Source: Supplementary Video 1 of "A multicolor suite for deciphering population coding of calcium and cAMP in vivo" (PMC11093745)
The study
The authors engineer a green fluorescent cAMP indicator (cAMPinG1) and a red fluorescent calcium indicator (RCaMP3), characterise them in cultured cells and brain slices, and use them to image calcium and cAMP in the brains of living mice.

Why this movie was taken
It is a test of RCaMP3 alone in large-field imaging. A virus (AAV) carrying RCaMP3 under the eSyn promoter was injected into the neonatal somatosensory cortex; about 8 weeks later a 4.5-mm craniotomy was made over an area including the right primary somatosensory cortex. Layer 5 neurons of an awake mouse were imaged with a fast wide-field two-photon microscope (FASHIO-2PM, 1,040 nm excitation). Single greyscale panel: RCaMP3 fluorescence, brighter when calcium rises. The imaged area is 3.0 × 3.0 mm (originally 2,048 × 2,048 pixels, here 720 × 720), acquired at 7.5 Hz, about 0.13 s per frame, for about 30 s; clock in seconds at top right, no scale bar. Images were Kalman-filtered. No stimulus is mentioned.

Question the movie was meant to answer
What calcium signals, if any, can be detected with RCaMP3 across this large field in layer 5, and at what spatial detail?

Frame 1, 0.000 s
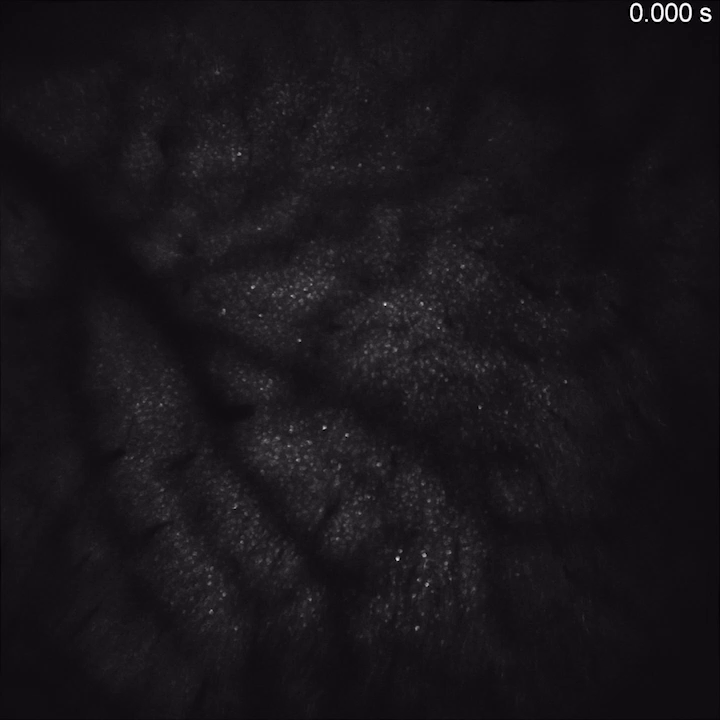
The cells here are layer 5 neurons in and around the somatosensory cortex of an awake mouse. Layer 5 is the cortex's main output layer, where large pyramidal cells integrate input along their dendrites and send spikes to other cortical areas, striatum, thalamus, brainstem and spinal cord. Each spike opens voltage-gated calcium channels. Calcium then binds the calmodulin part of RCaMP3 and brightens its red fluorescent protein, and the signal fades as pumps and exchangers clear the ion and the sensor releases it. The eSyn promoter restricts the sensor to neurons but does not by itself select pyramidal cells. The recording asks whether such transients can be resolved cell by cell, deep in tissue, across 3 mm.

At this moment most labelled neurons look dim, as expected near resting calcium. They appear as densely packed, soma-sized spots, so cellular detail survives at this depth. A few scattered somata stand out strongly, including a small group toward the lower part of the close-up. They may be firing, or may simply carry more sensor; one frame cannot separate these. The dark branching bands are probably shadows of overlying blood vessels, and the dim margins may reflect weaker viral expression or illumination, so neither should be read as silent cortex.

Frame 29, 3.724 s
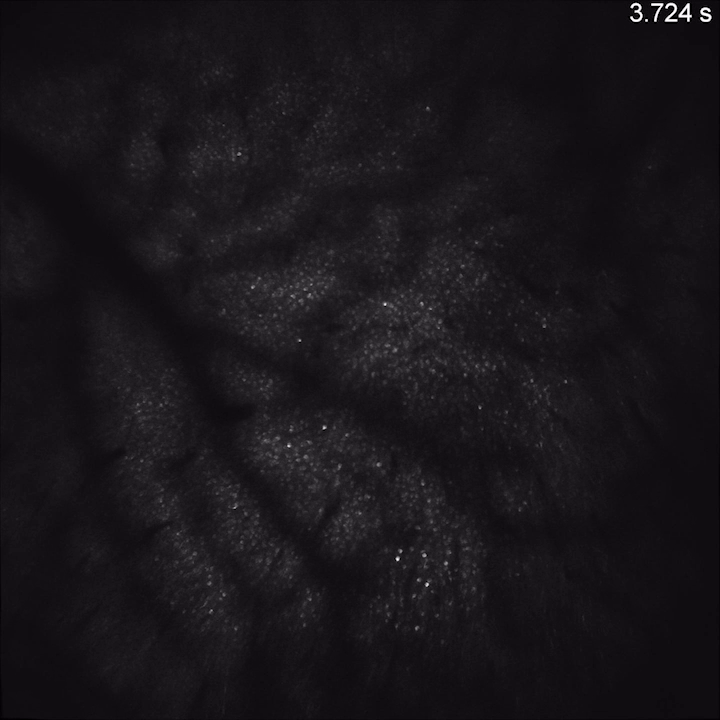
Individual layer 5 neurons are changing their calcium independently of their neighbours. In the patch just above the lower group, one soma is only slightly brighter at about 1.2 s, stands out by 1.9 s, stays bright past 3 s and has begun to dim by 3.7 s. A brief burst of spikes would explain this, with calcium entering faster than it is cleared; the lingering signal need not mean continued firing, since sensor unbinding and Kalman filtering both stretch the decay. Another soma in the same patch, bright at the start, sinks gradually and is still above many neighbours at 3.7 s, probably the slow tail of earlier firing. Most surrounding cells change little, so there is no patch-wide wave here, and sparse firing without an imposed stimulus seems likely.

Most of the bright lower group stays prominent, but it is not constant: two of its somata gain roughly a quarter to a half in their first one to two seconds. Those gains favour raised and changing calcium over high sensor content alone.

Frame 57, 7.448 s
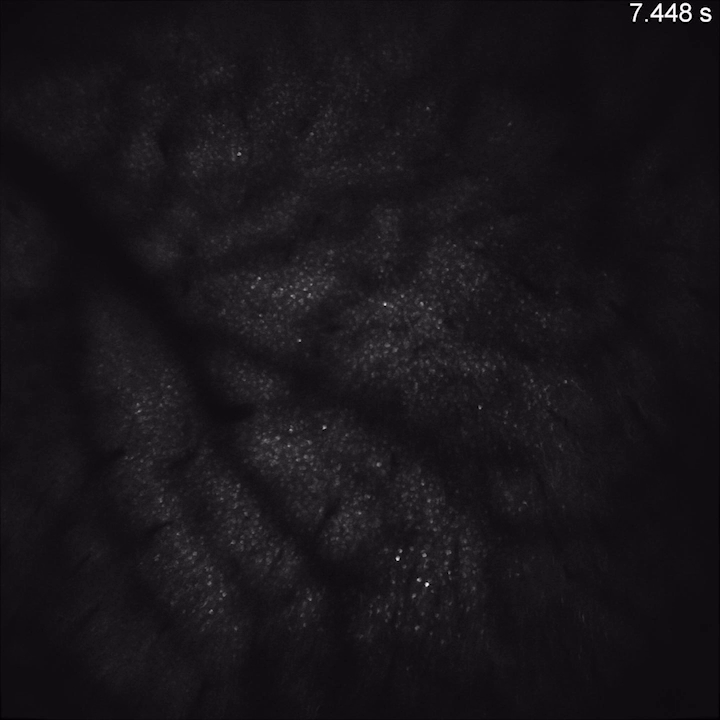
Layer 5 activity is still sparse, and the set of active neurons is turning over. In the patch just above the lower group, the soma that came on around 1.9 s falls back toward its neighbours' level by about 5.6 s. By then a second soma roughly 70 µm away has brightened, and it remains visible at 7.4 s. Probably the first cell stopped firing and its calcium was pumped out while the second fired separately. Being neighbours in sequence does not show that one drove the other.

A soma on the far side of a vessel shadow also fades over these seconds. Meanwhile, the patches as a whole keep nearly the same brightness, with no clear sign of synchronous recruitment.

In the lower group, two somata remain strongly bright, and one of them has strengthened further since 3.7 s, which points to sustained or repeated firing more than to a fixed sensor load. Another has dimmed, so its earlier brightness was probably at least partly calcium-dependent. RCaMP3 is thus reporting changes in single cells within densely labelled tissue.

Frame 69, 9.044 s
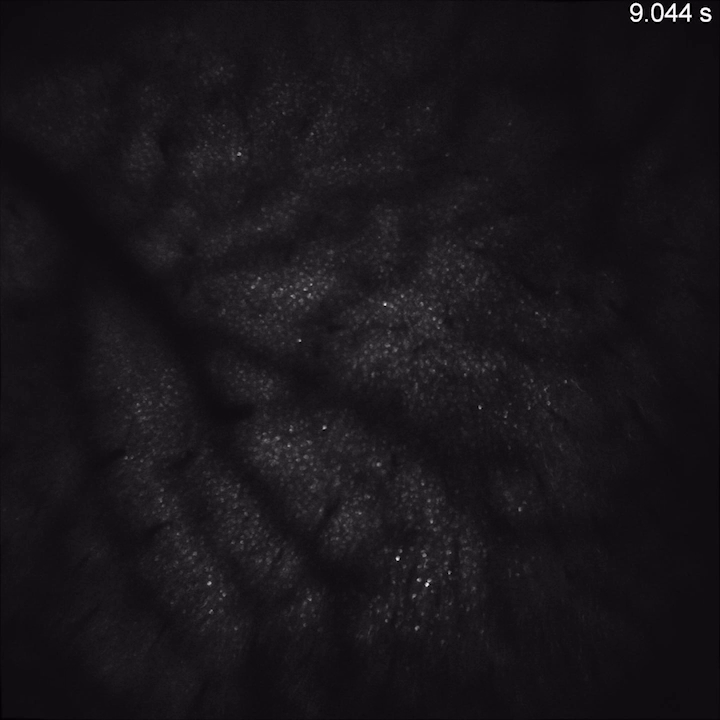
Layer 5 keeps switching single neurons on and off at scattered sites. In the outer strip beyond the vessel shadows, one soma is no brighter than its neighbours until about 8.2 s, stands out by 8.5 s and is still bright at 9.0 s. A bright soma roughly 120 µm away hardly changes. A rise within a few frames fits a short burst of spikes opening voltage-gated calcium channels faster than pumps can clear the ion; the spikes themselves are too fast to resolve at 7.5 Hz.

Farther up the same side of cortex, a few somata that were bright at 7.4 s sink back toward their neighbours over the interval, probably as calcium is cleared and RCaMP3 releases it.

In the lower group, the strongest somata persist, while another soma near its lower edge has brightened by the end. The central patch is largely steady, so recruitment still looks cell by cell rather than regional, although weak shared activity could go undetected.

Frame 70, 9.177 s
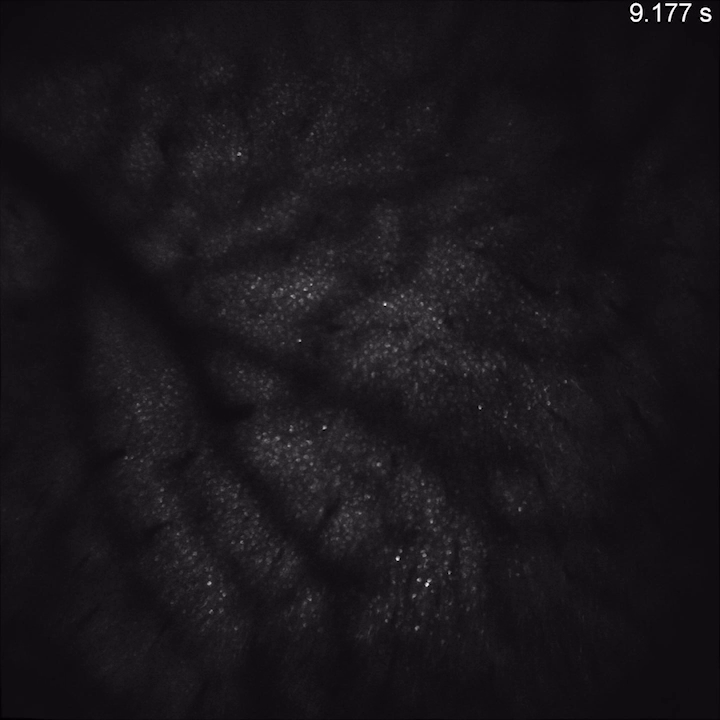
Layer 5 begins to light up as a population in this single 0.13 s step. Between the large vessel shadow and the outer cortex, roughly six in ten labelled spots gain at least 5%, against about one in twenty in ordinary frames, and almost none lose signal. The gain per cell is small, so the eye sees only a faint lift of the central patch, the patch above the lower group and the lower group itself. A near-simultaneous increase in spiking, opening calcium channels in many cells at once, is the likeliest cause, probably from input they share.

Across the large vessel the neurons stay level in the same frame. A lamp or detector fluctuation would have lifted them too, and a focal shift should dim some cells as others sharpen, so neither explains a one-sided, almost purely upward change well.

Beside the central patch, toward the outer cortex, a few thin, line-like structures lie among the somata. They are probably dendrites or axons filled with RCaMP3, so some subcellular structure may be resolved, but they show no distinct event of their own here.

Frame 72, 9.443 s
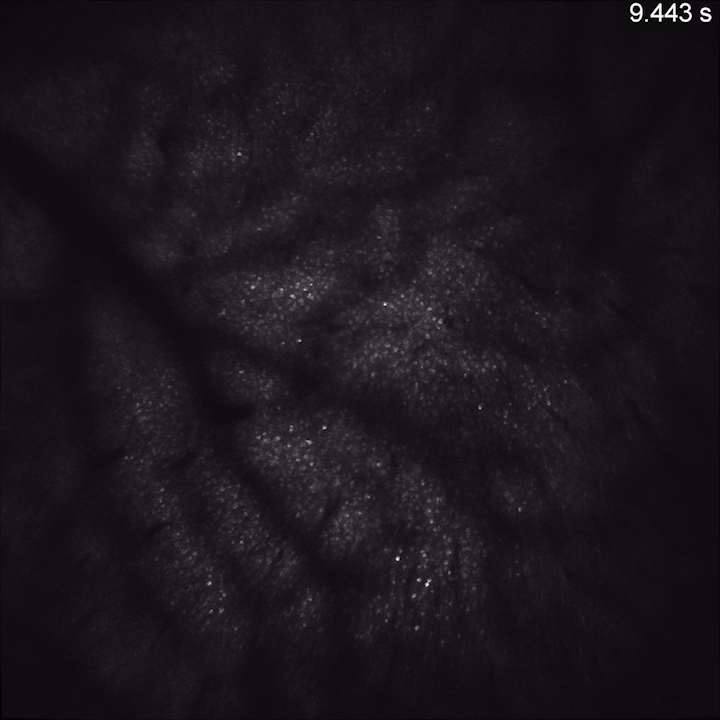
Layer 5 neurons across most of the field's labelled cortex raise their calcium together over about 0.27 s. The average gain reaches roughly 20% over the resting level, and the central patch, its neighbour, the patch above the lower group, the lower group and the outer strip all climb in the same frames, with no visible front running across them. Within that shared rise the cells differ: a soma in the patch just above the lower group goes from modest to among the brightest there, while a bright neighbour roughly 70 to 90 µm away gains little. About 400 µm off, a soma in the small patch enclosed by vessel shadows also emerges.

Near-synchronous spiking driven by common input is the likeliest cause. In other awake mice, large sets of cortical neurons change activity together with spontaneous movement or arousal [PMC11136495], so a twitch or whisk is a reasonable guess, but the movie does not show behaviour. Haze between the somata rises too, from neurites or out-of-focus cells, and must carry part of the gain.

Cortex across the large vessel stays level, and so do a few strong lower-group somata, so this is not a global change in brightness.

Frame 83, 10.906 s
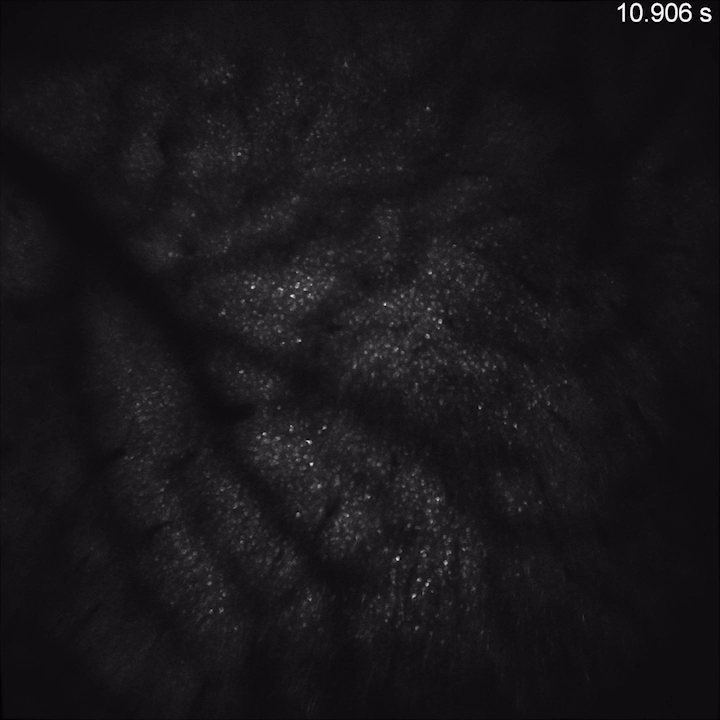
Layer 5's shared calcium rise peaks at about 9.8 s and is roughly half cleared by 10.9 s. At its height nearly nine in ten labelled neurons on the lower group's side of the large vessel are more than 10% above their level before 9 s, and about four in ten more than 25%; across the vessel fewer than one in ten are. The climb took about half a second and the fall is slower, the shape expected when a short volley of spikes ends and pumps and exchangers, with sensor unbinding and filtering, set the decay. A plain change of focus would not favour that shape.

Cells leave the event on their own schedules. In the patch just above the lower group, a soma that gained most between 9.4 and 10.1 s stays bright to 10.9 s, as does the neighbour about 90 µm away that rose at 9.4 s; others at the patch's lower edge and toward the lower group also stay up, probably through further spikes. The outer-strip soma that came on around 8.5 s has lost about half its gain.

One of the lower group's strongest somata falls by more than a quarter while most cells rise, so its brightness is not just sensor content and its firing may be reduced during the event.

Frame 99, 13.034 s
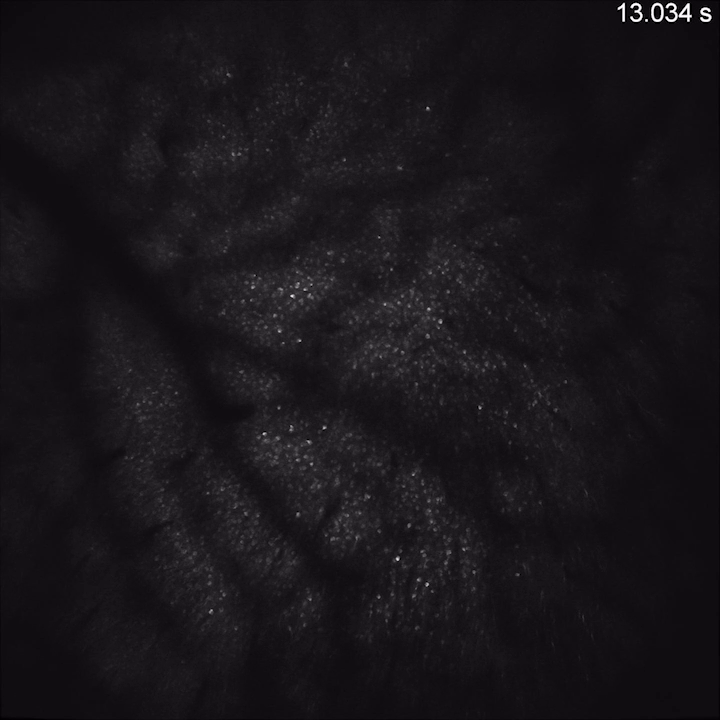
Layer 5's population event dies away, but with a second, smaller pulse on the way. The shared calcium signal keeps falling to about 11.6 s, lifts again over two or three frames to about 12.1 s, then declines to near its resting level by 13.0 s. The pulse is clearest in the central patch and reaches about one neuron in five on this side of the large vessel, with no matching rise across it. A brief renewal of the same shared drive is the likeliest explanation.

Single cells ride on this differently. In the patch above the lower group, the soma that was bright until 10.9 s fades gradually, losing about two-thirds of its gain by 13 s, and its partner about 90 µm away dims too. That slow fall fits pumps and exchangers removing calcium once spiking slackens, stretched by sensor unbinding and filtering.

Some strong lower-group cells dim while two others persist, so signal loss is not uniform. A soma at the group's outer edge comes on with the pulse, rising from about 11.4 s, and an isolated spot far from the group strengthens.

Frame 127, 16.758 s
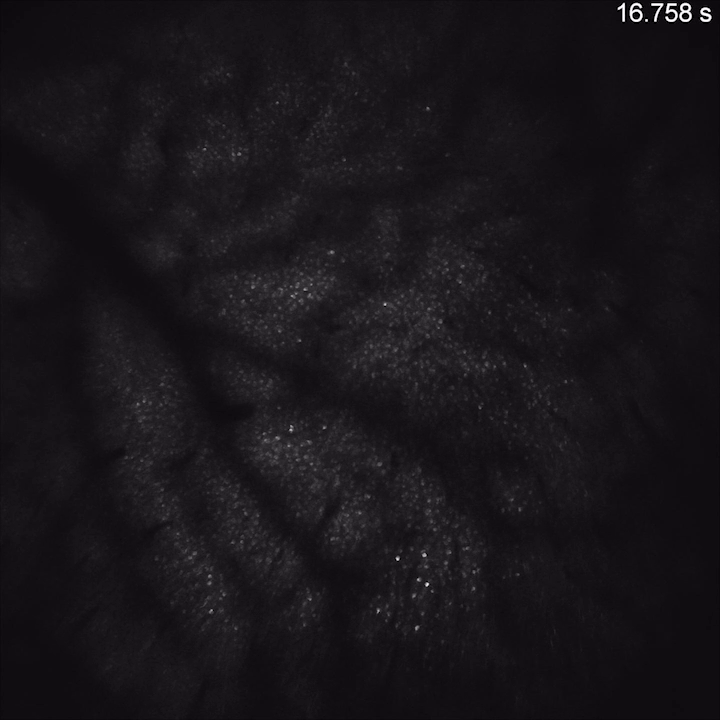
Layer 5 is clearing calcium from many recently bright neurons while a few others, mostly in or near the lower group, raise theirs. Across the vessel shadow from the patch above that group, several strong somata sink toward their neighbours by about 14.2 s, as do a soma in that patch and, more gradually, the isolated spot noted earlier. Less spiking would let pumps and exchangers outpace calcium entry, although a small focal shift could contribute to dimming this widespread.

A shift alone would poorly explain selective rises. Beyond the same shadow, a modest soma stands out by 14.9 s and stays bright to 16.8 s, so repeated spikes probably prolong its signal. A cell at the lower group's lower edge has also brightened by then. In that group, another soma rises between 16.1 and 16.8 s, while a bright cell roughly 110 µm away persists. Local shared input might favour this cluster, but each cell's separate timing shows no group-wide burst.

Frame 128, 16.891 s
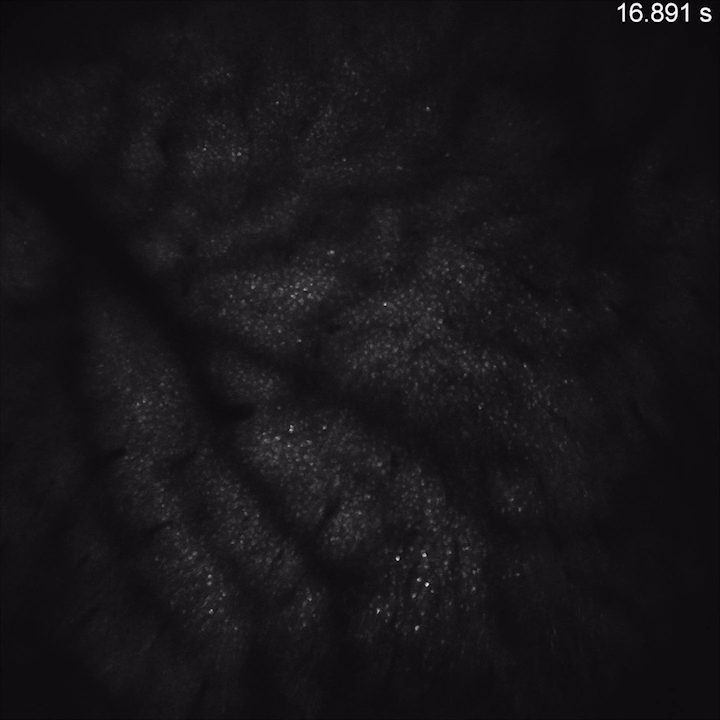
Layer 5 shows no clear new calcium onset or offset over this single 0.13 s step. The soma in the lower group that had risen by 16.8 s is still bright, as are its strong neighbour roughly 110 µm away, the cell at the group's lower edge and the bright cells in the patch beyond the vessel shadow. None has begun an obvious decay, as expected when pumps and exchangers take longer than one frame to clear calcium, with sensor unbinding and filtering adding persistence. The frame therefore cannot tell us whether these cells are still spiking.

The somata also keep their positions, so there is no visible sideways tissue movement here, although this does not exclude a small change in focal depth. Slight softening among the faint cells toward the outer cortex is no larger than frame-to-frame flicker and should not be read as silencing.

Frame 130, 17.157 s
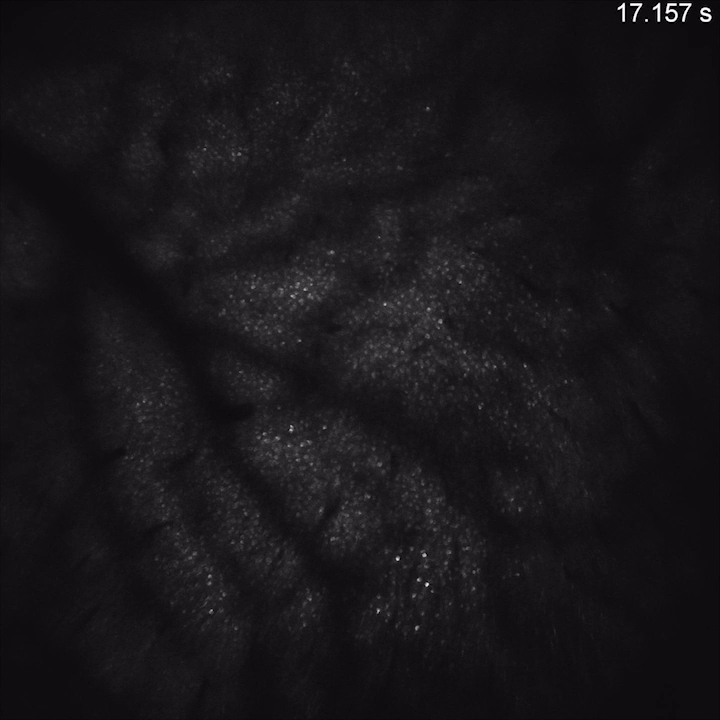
Layer 5 starts a second population event: within about 0.27 s, neurons throughout the near side of the large vessel raise their calcium together. Roughly half the labelled spots there gain at least 5% in the first frame and nearly as many again in the next, almost none fall, and cortex across the vessel stays level. The clearest single cell is a soma on the outer side of the central patch, modest at 16.9 s and among the brightest there by 17.2 s; another roughly 70 µm away rises with it, as do somata in the neighbouring patch and the patch above the lower group. A volley of spikes from shared input is the likeliest cause, and the patch's diffuse lift probably adds neurites and out-of-focus cells doing the same.

Not every cell joins: a bright soma about 240 µm away dims slightly and the lower group's strongest somata hold steady. The tissue also slides sideways by about a third of a micrometre, which hints that the animal moved and may explain why fine vessel shadows sharpen. A shift that small, shared by level cortex across the vessel, is unlikely to produce the rise itself.

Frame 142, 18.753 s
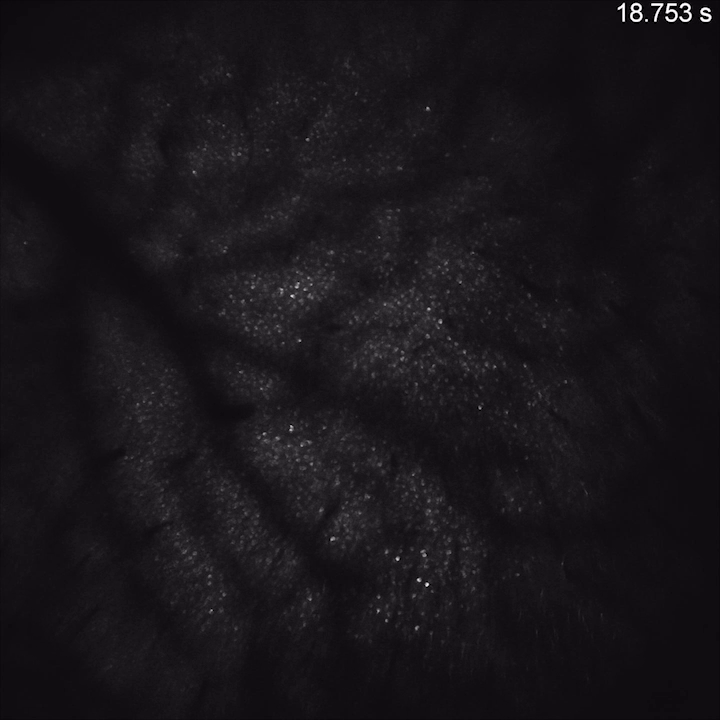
Layer 5's second population event peaks between about 17.3 and 17.8 s and is mostly cleared by 18.8 s. About two-thirds of the neurons on this side of the large vessel pass 10% above rest, fewer and by less than in the event at 9 to 10 s, and most of the gain is in the central patch and its neighbour. The half-second climb and slower fall again suggest a short shared volley followed by calcium removal. About half of the strongest responders were also among the strongest in the first event, where chance would give a fifth, so the drive probably reaches a partly fixed set of cells.

The soma on the central patch's outer side stays bright past 18.2 s and then weakens, and somata in the neighbouring patch peak around 18.0 s. At the lower edge of the patch above the lower group, a soma brightens by about 18 s and stays up longer than the rest, probably from extra spikes. Against the trend, the cell about 240 µm from the central soma keeps fading, and one strong lower-group soma dims while others persist.

Thin processes, probably dendrites or axons, become clearer toward the outer cortex. Calcium entry into them during the shared event is possible, but a small change in focal depth is as likely.

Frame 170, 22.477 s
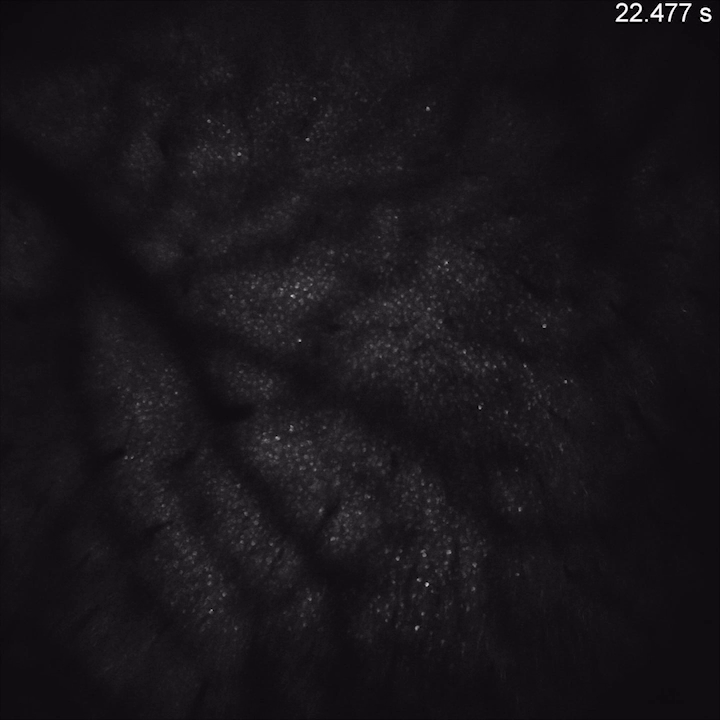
Layer 5 again exchanges one scattered set of active neurons for another. The soma that brightened around 18 s at the lower edge of the patch above the lower group has lost most of its signal by about 20 s, so calcium clearance now exceeds entry. In the same patch, a different soma stands out by 20.6 s and is still bright at 22.5 s, while a neighbour roughly 75 µm away remains visible; repeated spikes could sustain the new signal.

Across the large vessel shadow, one soma emerges by about 20 s, is strongest near 20.6 s and then weakens, a brief transient. Others appear in a distant patch by 20.6 s and beyond the central patch by 21.3 s, with no obvious travelling front. One central soma and one lower-group cell dim while other lower-group cells persist.

The thin processes toward the outer cortex become less distinct. Their joint appearance and loss fits a small, reversible focal shift, though calcium changes in them remain possible.

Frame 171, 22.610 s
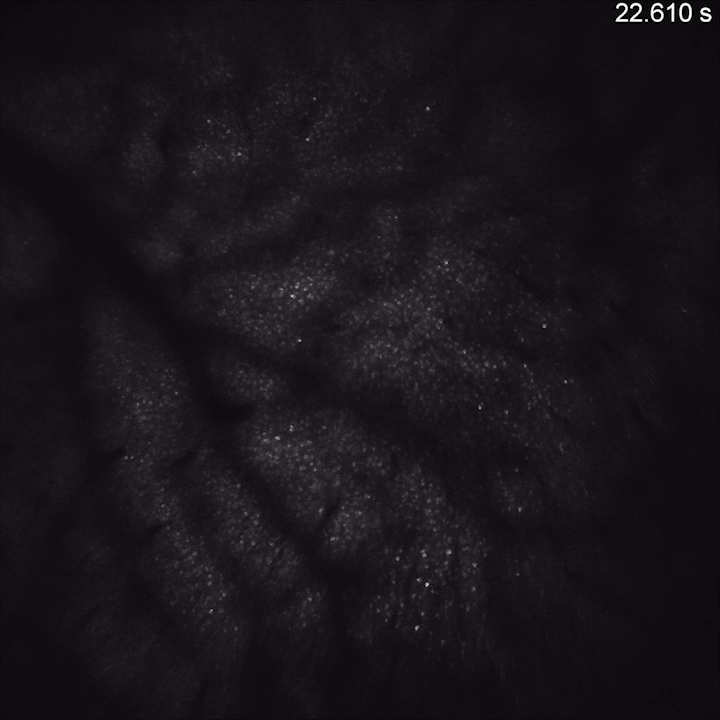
Layer 5 shows the first faint sign of another shared change in this single 0.13 s step. In the patch above the lower group, the soma that stood out by 20.6 s and its neighbour roughly 70 µm away both stay bright, as do the strongest lower-group cells and the isolated bright somata beyond the central patch. Two seconds of signal in the first soma is easier to explain by repeated spiking than by one brief burst, but sensor unbinding and filtering prevent a firm conclusion.

Underneath these steady cells, about one in five labelled neurons on this side of the large vessel gains 5% or more, several times the usual frame-to-frame rate, and almost none fall; cortex across the vessel does not join. This is why the central patch looks very slightly crisper. Spiking beginning in many cells at once would do this, but the step is so small that one frame alone cannot establish it.

